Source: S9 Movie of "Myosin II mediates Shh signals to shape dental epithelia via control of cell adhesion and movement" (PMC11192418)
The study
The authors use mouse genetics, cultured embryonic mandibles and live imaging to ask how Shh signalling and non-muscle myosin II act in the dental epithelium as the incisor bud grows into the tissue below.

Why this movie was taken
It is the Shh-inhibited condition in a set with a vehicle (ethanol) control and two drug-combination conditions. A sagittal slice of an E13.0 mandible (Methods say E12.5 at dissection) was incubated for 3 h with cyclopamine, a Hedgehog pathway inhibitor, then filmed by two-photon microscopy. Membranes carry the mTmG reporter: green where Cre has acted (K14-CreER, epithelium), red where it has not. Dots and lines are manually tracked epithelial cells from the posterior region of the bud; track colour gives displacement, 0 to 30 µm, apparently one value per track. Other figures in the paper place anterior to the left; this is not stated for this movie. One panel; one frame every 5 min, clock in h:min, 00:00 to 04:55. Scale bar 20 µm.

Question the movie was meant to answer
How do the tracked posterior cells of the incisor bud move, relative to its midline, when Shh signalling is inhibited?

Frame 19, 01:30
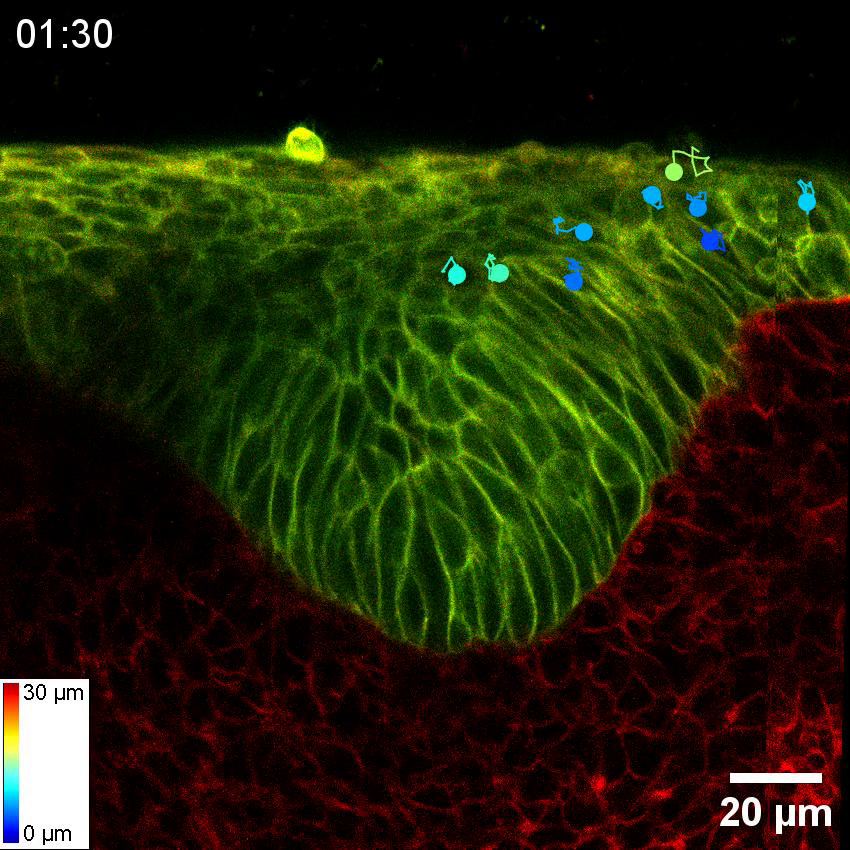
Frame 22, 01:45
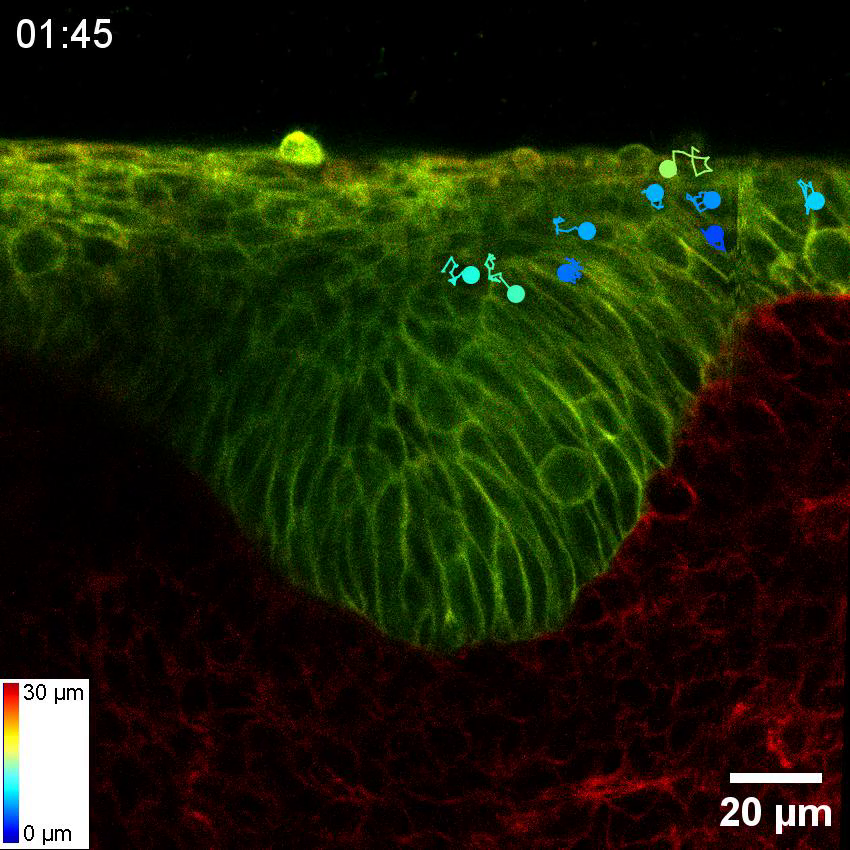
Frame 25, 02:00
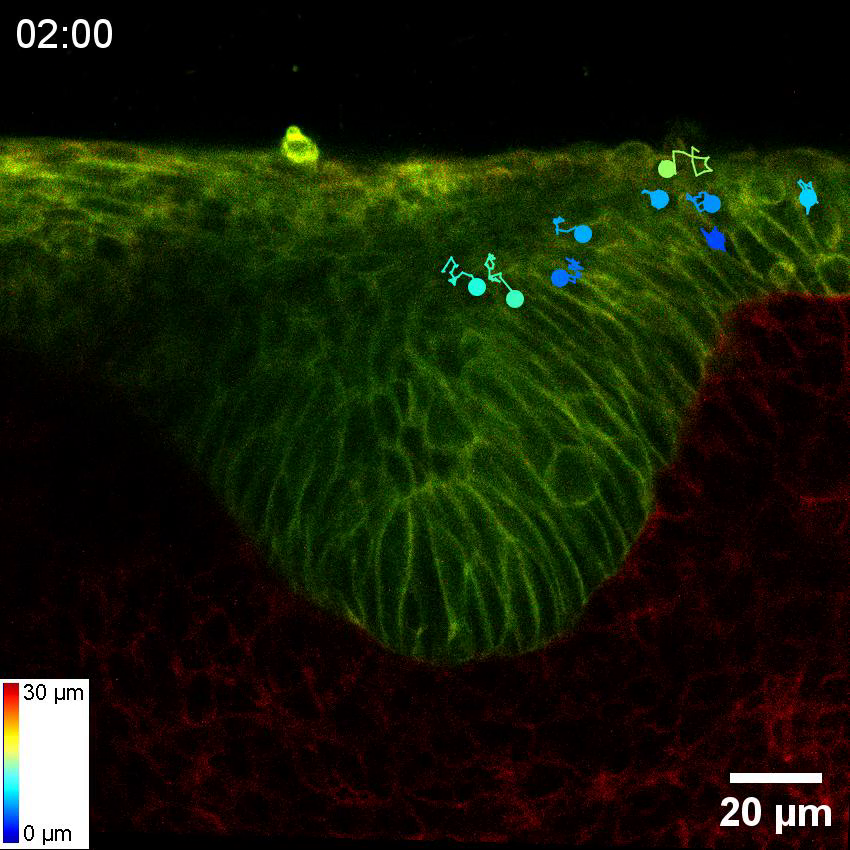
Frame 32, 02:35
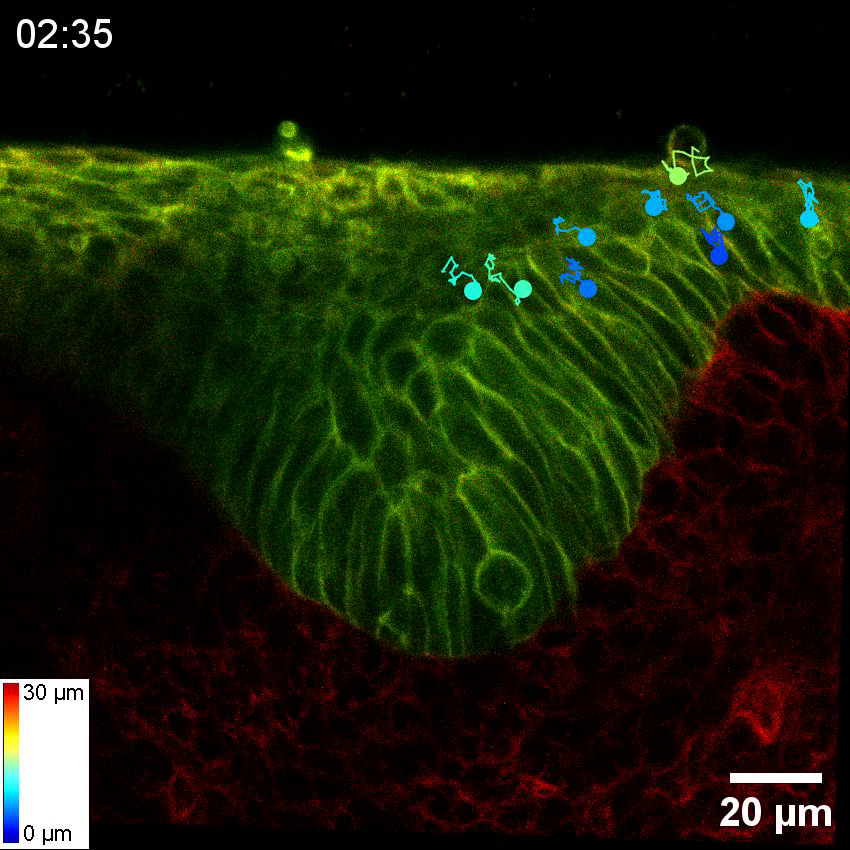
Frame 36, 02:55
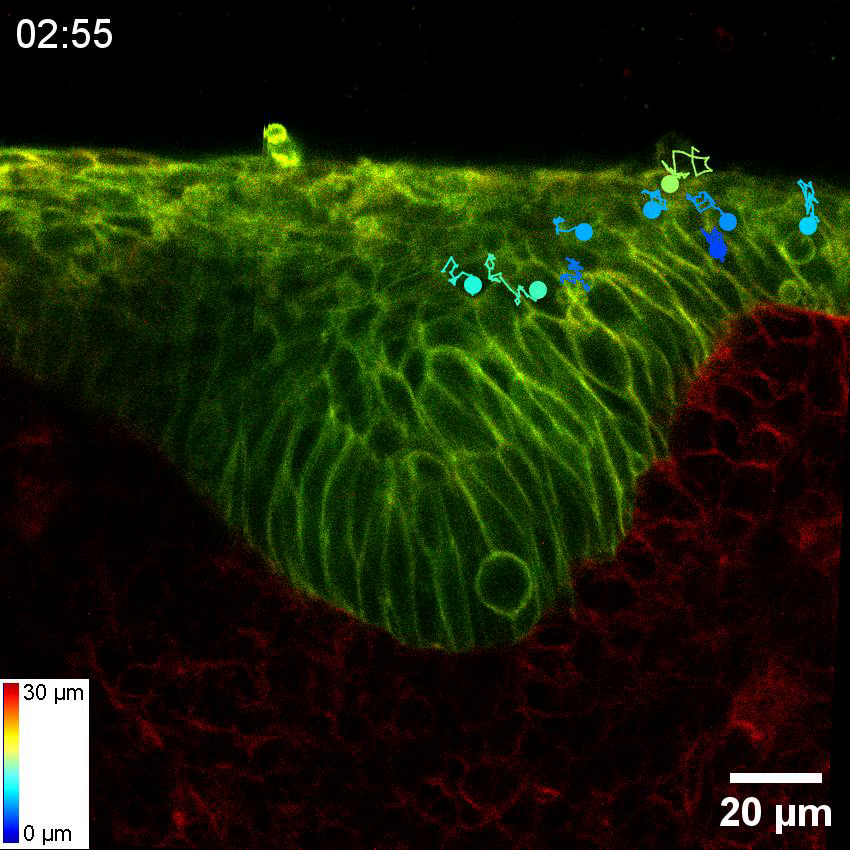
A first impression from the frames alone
Surface and deeper cells move in opposite directions, shearing the upper bud. Seen in frames: the surface cell and its neighbour go about 13 and 6 µm toward the midline, while the midline pair goes about 9-11 µm posteriorly. The horizontal gap between the posterior member of the pair and the cell beneath the surface cell shrinks from about 36 to 19 µm, although they lie at different depths. A loose round cell resting on the posterior surface also shifts about 8 µm in the same direction as the surface cell when seen between 00:00 and 02:45, an independent tracer. Inference: the covering layer and core are mechanically uncoupled. With Shh inhibited, surface sliding may continue without being transmitted to the suprabasal cells below. Other work describes suprabasal cells intercalating and pulling inward in tooth buds, so loss of coupling is an alternative to loss of motility.

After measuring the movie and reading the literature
Tooth bud's surface slides, deeper cells mostly don't
In the one filmed mouse tooth bud with Hedgehog signalling blocked, the outermost cells slid forward while tracked cells 18 micrometres or more below shifted slightly the other way (6 of 6), whereas at those depths tracked cells moved forward in the untreated and rescued buds (9 of 9).

Three tests this idea needs could not be run: a second cyclopamine slice, a measure of adhesion by layer, and the z-stacks. A fourth, whether the myosin mutant shows the same opposed layers, came out against it. What follows describes one bud.

A tooth bud sinks and narrows when cells on its flanks move toward its midline. The paper filmed this after blocking Hedgehog signalling and concluded that posterior cells move inefficiently. The first reader saw surface and deeper cells going opposite ways.

That is in the pixels. Three of three tracked cells within 14 µm of the surface move anteriorly and six of six at 18 µm or deeper move posteriorly; the quoted gap shrinks from 36.7 to 20.0 µm. Individual tracks are noisy, none of four tested drifting beyond jitter over f19-60, and much of the pair's shift falls where frames have seams. Masked tissue flow gives -18 µm in the top 9 µm and +6 at 20-30 µm, and leaving out the seam frames or the tilted last frames keeps it. But the deep layer is mixed: relative to the core, 17 of 48 windows go anterior, 8 stay, 23 go posterior.

The comparison movies change the meaning. The posterior surface moves anteriorly in 37 of 42 windows here, 30 of 34 in vehicle, 34 of 34 and 27 of 34 in the rescues. At 20-30 µm the anterior counts are 17 of 48 against 36 of 41, 46 of 49 and 38 of 45. So this bud differs below the surface, not at it. The deep cells are not clearly marching backwards: relative to the core their median is near zero. The 12-18 µm band does not separate this bud from the SC79 rescue, and vehicle has a milder gradient of its own.

The surface is not simply still converging. In vehicle, both rescues and the untreated bud S6 the anterior surface moves toward the midline; here it does not.

Seen: a steep shear under the surface of one treated bud, absent as opposed motion from five other movies. Untested: why. Weaker adhesion between layers is plausible, since E-cadherin falls after 24 h and superficial contraction is coupled to deeper cells in earlier work. Loss of deep-cell motility gives the same picture, reversed movement is already plotted for myosin mutants (Fig 5p), and a slice that flattens or drifts out of plane is about as likely.

The paper plots these tracks but pools them without depth. The decisive step is to split the authors' 30 cells per condition by depth, using the basal lamina as reference.

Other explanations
1. Slice-specific passive motion (about 35%): this slice flattens, tilts or drifts in z and its surface slides as one sheet. For: the surface goes one way along much of the bud and sinks; frame edge tilts up to 4.9 degrees late; seams; 0 of 5 other movies repeat it; n = 1 slice. Against: opposition present by f30 and without the late frames or f18-24; 5 degrees over 20 µm gives about 2 µm. Out-of-plane motion not testable.

2. Lost deep-cell motility or persistence, with the surface layer independent (about 25%). For: the authors' own finding; Fig 5p shows myosin-mutant cells moving away from the midline, so reversal is known; the deep median is near zero relative to core. Against: nothing decisive; not separable from uncoupling here.

3. Registration or tracking artefact alone (about 5%). For: aligned with HyperStackReg; the sign depends on the reference. Against: a shift or small rotation cannot give about 24 µm of differential motion; flow without overlays agrees in sign.

4. Detached tracers over a still layer: unlikely; surface texture itself moves, though the round cell was not re-measured.

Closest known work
Nearest: PMC11192418 (opened), the same movie: inefficient convergence and lower adhesion under cyclopamine; reversed directions in myosin mutants. New here: only the split by depth in this one slice.

PMC4784948 (opened, passages): superficial cells of the tooth placode contract as a canopy, mechanically coupled to basal cells with E-cadherin; calcium chelation blocks bending. Same: layers coupled by adhesion. Differs: no Hedgehog inhibition or opposed layers in the passages read.

PMC7217937 (opened, passages): cyclopamine reduces salivary placode invagination while protrusions stay centripetal. Differs: other organ, protrusions not displacement.

PMC13682700 (opened by search, no match for live imaging or cell movement). PMC4760321 (abstract opening only).

Five searches found no report of surface-over-core sliding in a tooth bud.

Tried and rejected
- Dense optical flow timed out; replaced by windowed correlation.
- Dot tracking in S8/S10/S11 merged some neighbours; only the sign of dots at 18 µm or deeper is used.
- Summary script failed part-way; rerun.
- Rigid rotation: rejected on size. Late tilt and the f18-24 seams as sole cause: rejected by leaving them out.
- 'Surface still converges': rejected.
- '12-30 µm does not follow' (my first draft): withdrawn; only 20-30 µm separates, and only as a majority.
- Prediction that the myosin mutant would show opposed layers: tested in S7, not met.
- S6/S7 scale bars were not detected automatically; displacements there are in pixels.

